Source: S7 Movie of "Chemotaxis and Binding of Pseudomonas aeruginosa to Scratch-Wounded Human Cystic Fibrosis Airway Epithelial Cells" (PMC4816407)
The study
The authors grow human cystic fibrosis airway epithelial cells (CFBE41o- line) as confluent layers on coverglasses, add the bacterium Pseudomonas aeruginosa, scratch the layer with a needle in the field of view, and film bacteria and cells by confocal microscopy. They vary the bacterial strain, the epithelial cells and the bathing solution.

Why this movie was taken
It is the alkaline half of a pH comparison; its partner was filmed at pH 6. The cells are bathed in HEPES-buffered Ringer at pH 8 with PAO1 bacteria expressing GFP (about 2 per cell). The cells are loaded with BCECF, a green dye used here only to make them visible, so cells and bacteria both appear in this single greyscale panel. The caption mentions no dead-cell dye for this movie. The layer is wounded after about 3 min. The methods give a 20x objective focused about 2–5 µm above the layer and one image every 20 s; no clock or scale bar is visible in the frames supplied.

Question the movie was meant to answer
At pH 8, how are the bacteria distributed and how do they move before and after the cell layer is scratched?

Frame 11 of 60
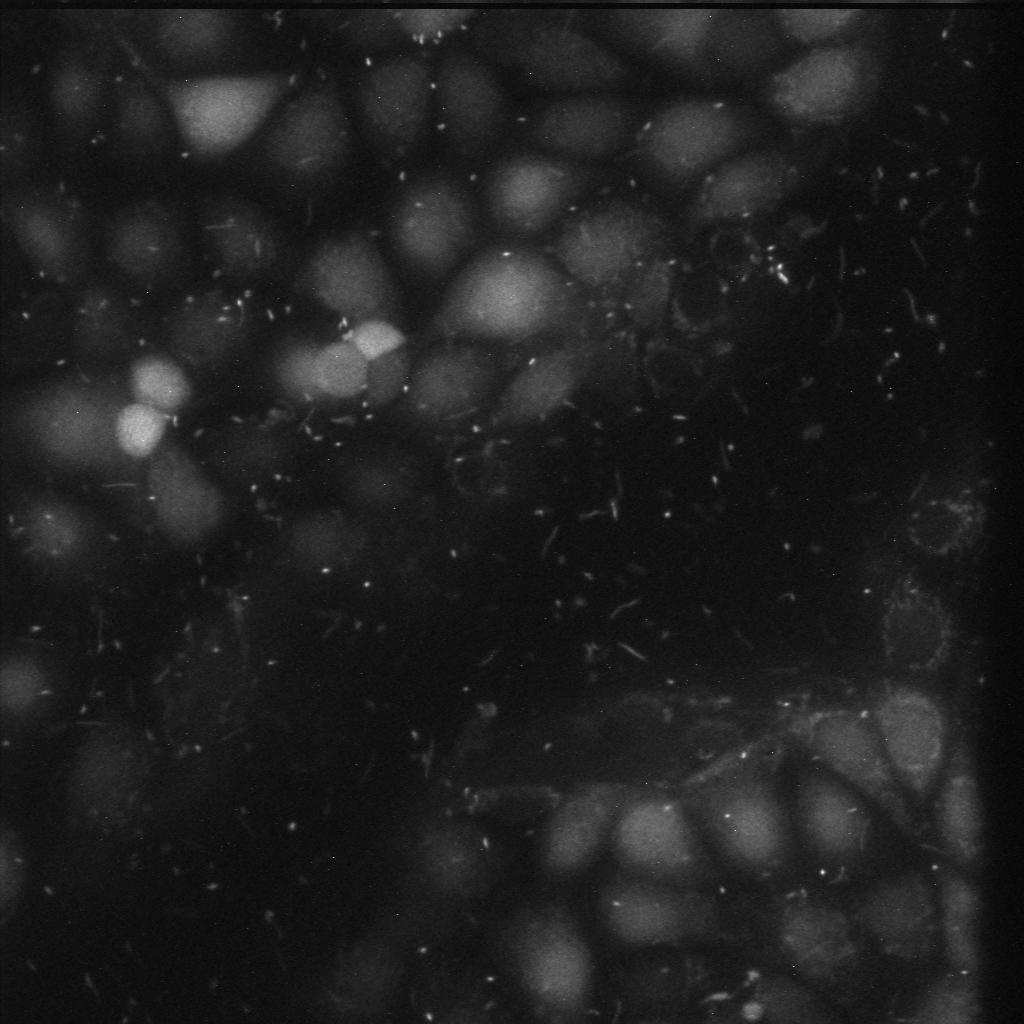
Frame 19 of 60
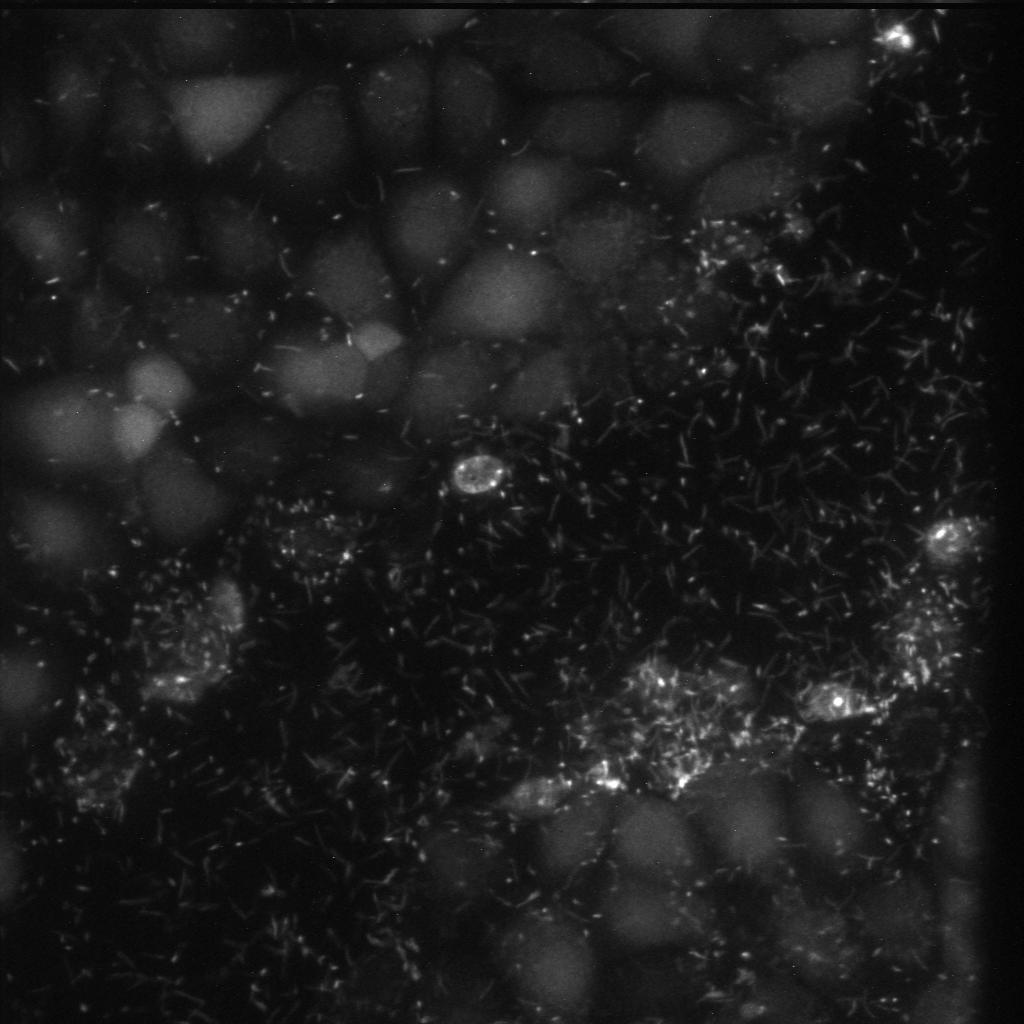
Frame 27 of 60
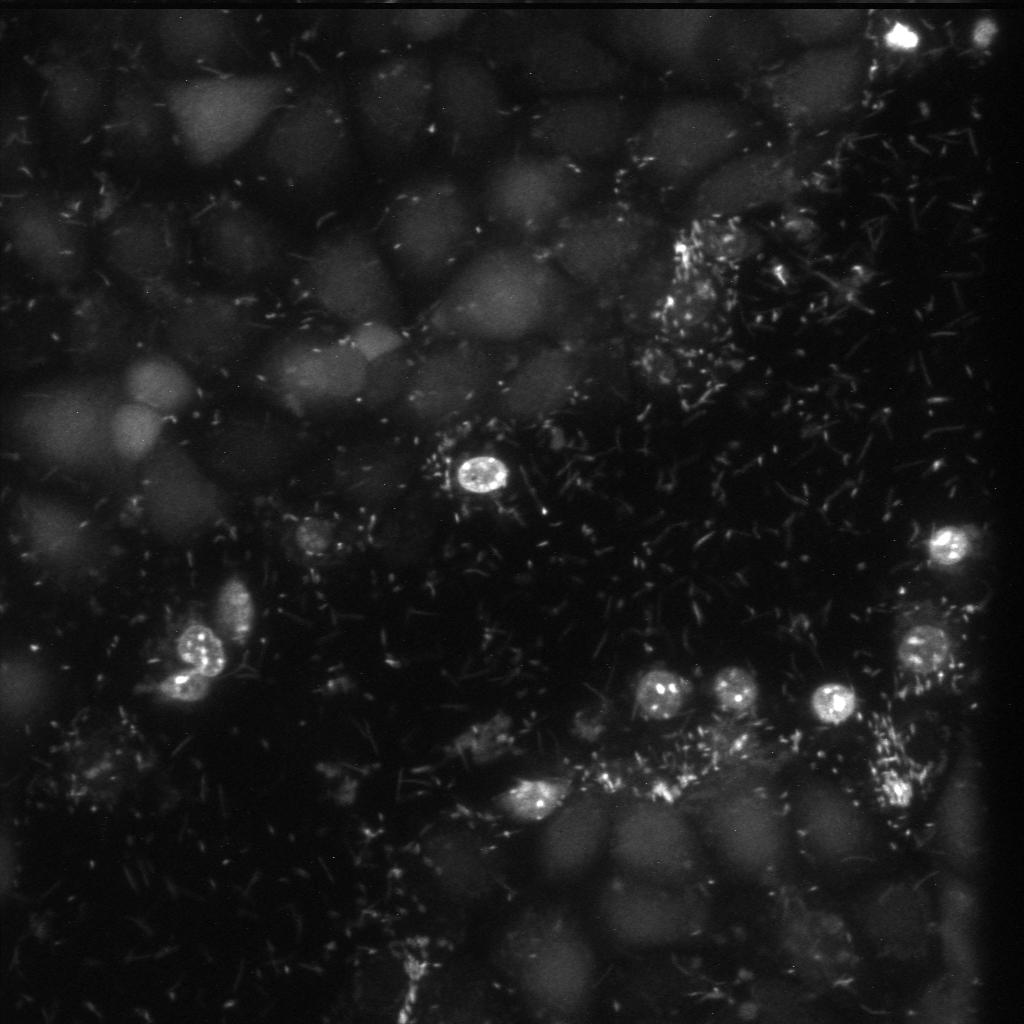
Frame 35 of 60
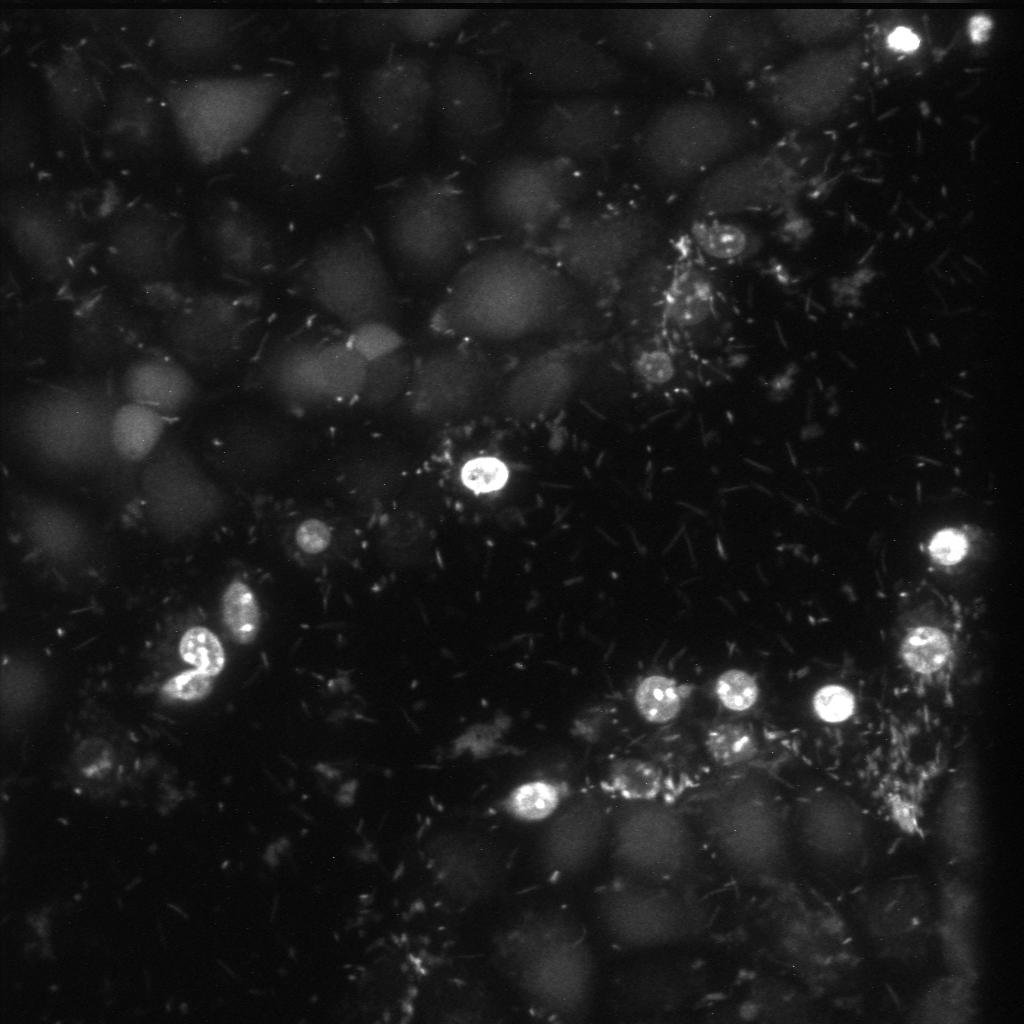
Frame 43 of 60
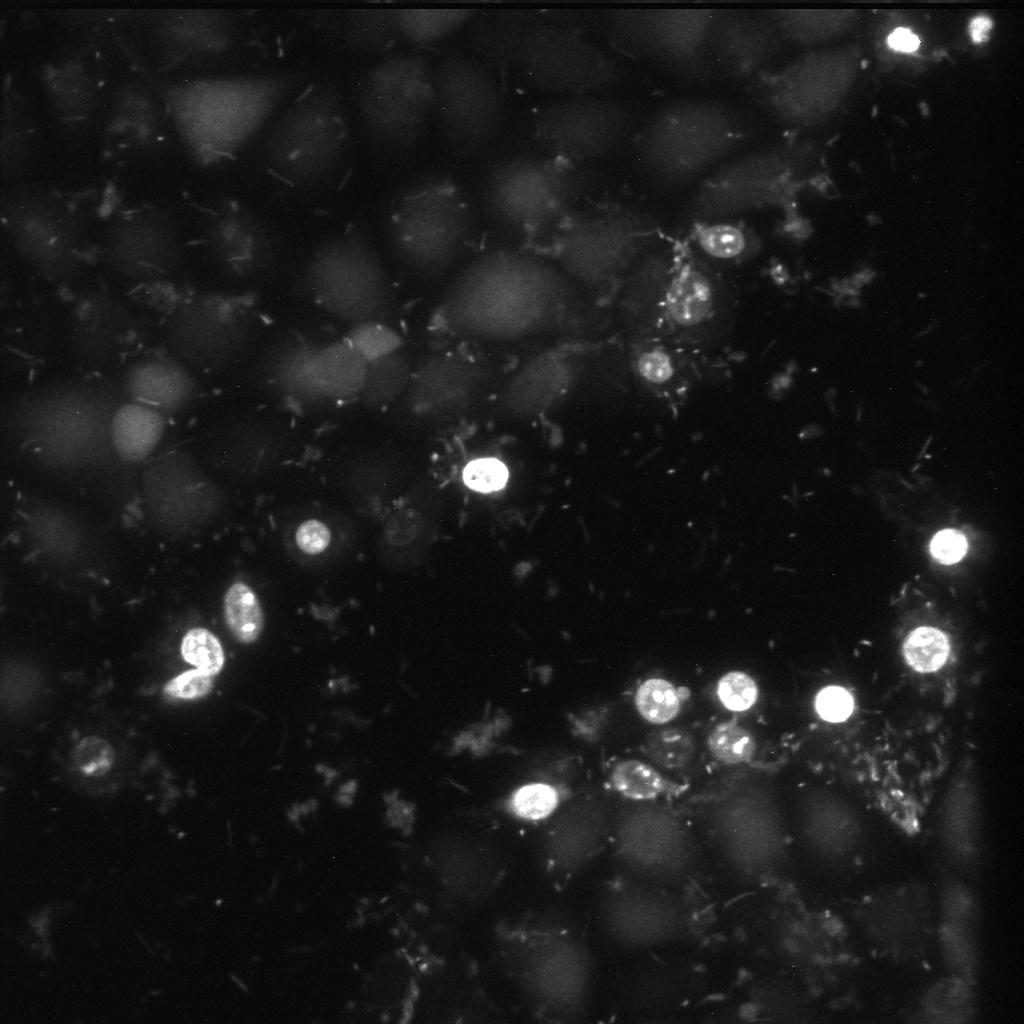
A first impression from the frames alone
BCECF loss and nuclear staining are separated by about one to more than ten minutes in different cells. Seen: many marginal cells are empty of diffuse BCECF by frames 11-12. Their nuclei then appear at very different times: one upper-margin nucleus by frames 14-16, several lower-margin nuclei by 19-24, the upper-margin trio about 31-38, and another near the lower-right patch about 46-60. Loss takes one or two images, whereas signal rises over minutes. Inference: a single large hole should pass both dyes at similar times, so lesions may differ in size or enlarge, or a binding partner or nuclear envelope may limit entry. Staining onset may therefore report a second stage of death rather than rupture itself. The caption names no nuclear dye, so the fluorophore is unknown.

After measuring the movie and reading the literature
Leaky wound-edge cells light up at different times
Cells torn at the edge of a scratch lose their preloaded dye within about a minute, but their nuclei then brighten over minutes and at different times; slow filling of the nucleus is the likeliest reason but was not directly tested.

Cells left along a needle scratch can be leaky but still attached. In this movie they empty of BCECF within one to three images, and their nuclei then brighten over minutes, not together. Of 21 usable nuclei, 7 first rise by frame 16, 9 at frames 17-23 and 5 at frames 28-38; four intact cells and two bare-wound sites never do. In the best-placed pair both cells empty by frame 13; one stains about 8 min later, the other not by the end. The reader's contrast is right but its dates are late: the upper trio starts at frames 17-23, and no stained nucleus here lags over ten minutes. One candidate appears abruptly and is excluded.

Late visibility need not mean late entry. In 11 of 21 nuclei a delayed start beats a simple early rise, but in 7 of those 11 a smooth accelerating curve that starts early fits better still. Unknown display scaling changes the result, so this movie cannot separate onset from rate.

S8 helps more: propidium has its own channel and bacteria cannot chemotax. There 18 of 21 nuclei start within about 1.5 min of wounding with tenfold different slopes, and 3 of 21 start about 4, 7 and 11 min later. Bacterial swarming is therefore unnecessary. The blue loss is partly confounded by a field-wide calcium dip. S1 agrees on noisy traces (9 nuclei, 4-18 min). In S11 2 of 4 emptied rims brighten, S9 shows none, and S6 cannot be scored.

The premise that one hole should pass both dyes at similar times is weak. By hand estimate, a half-micron hole empties soluble dye in seconds but needs of the order of an hour to supply the nucleic acid at 1 uM. Unequal lesions made at one moment would give a broad spread. Published work says dye exit and propidium entry are not equivalent (PMC5861730) and that nuclear signal depends on accumulation (PMC5574961). The reader listed unequal lesions and a binding partner as options, hence partly supported; a second stage of death is not shown.

Still open are the three flat-then-rising S8 nuclei: an RNA sink or a later enlargement could explain them. Lesion size was never measured, and the dye in S7 nuclei is not named. Fig 1B already plots the average mismatch; Fig 4B shows these nuclei without comment; Figs 5 and 6 were not opened. A real, largely expected effect.

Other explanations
1. Lesion enlarges or a second rupture occurs later (about 25%). For: 3 of 21 S8 nuclei (8, 22, 24) flat then rising; UL17 and UL19a in S7 prefer a hinge. Against: 7 of 11 hinge-like S7 nuclei fit a smooth early-starting curve better. Not excluded; no size-graded tracer.
2. Nuclear envelope or occupied sites as gate (about 5%). Late S8 cells 8 and 22 gain green (63 to 88, 65 to 102) while red is nearly flat, then lose it as red rises; 4 intact cells do not gain green. If this is Syto 11 carried by the bacteria, nucleic acid was reachable before PI. Cell 24 gains little (58 to 69), the movie is a compressed overlay, and Syto 11 is itself cell-permeant, so this is only a hint.
3. Focus, rounding into plane and contraction (about 7% as main cause; contributes). For: focus set above the layer, step at frame 50, nuclei shrink. Not corrected per nucleus; the file has one plane.
4. Overlying GFP bacteria (2%): hide onset in the lower patch (L25b), but nuclei stay bright after the swarm leaves and density does not predict onset.
5. Display scaling (1% as cause): cannot stagger cells in one frame but changes fitted curve shape.

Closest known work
Nearest: PMC5861730 (opened by passages): preloaded calcein efflux and propidium influx in electropermeabilised cells are not equivalent readouts. Same: anion exit versus binding-cation entry. Differs: nanosecond pulses rather than a needle scratch.
PMC5574961 (opened by passages): single-cell intercalator uptake after ultrasound; signal rises at about 10^-3 per s, depends on concentration and cell line, and reflects nuclear accumulation, not just uptake. Differs: injury and no dye-loss measure.
PMC5509797 (opened by passages): mechanical wounds are hard to control in size and cells may not be uniformly damaged. Differs: toxin, plate reader.
PMC12663178 (opening of abstract only): PI uptake rate varies with distance from injury in E. coli.
Left as new: only the per-cell spread of staining after dye loss at a scratched epithelial edge. Eight title/abstract searches found no such measurement; that is weak evidence of absence.

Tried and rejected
UR1 as a late stainer (abrupt appearance). Bacterial density as driver of onset (no correlation). Automatic rising-blob detection mixes bacteria with nuclei, so its S7 (36) and S6 (8) counts are not used; its S11 '+38' object lies by a loose bright cell and is not counted as a rim. First S8 script failed, rerun in checks. S1 traces dip when green bacteria pass. Pre-wound BCECF at nuclear positions is unreliable where the needle moved cells.

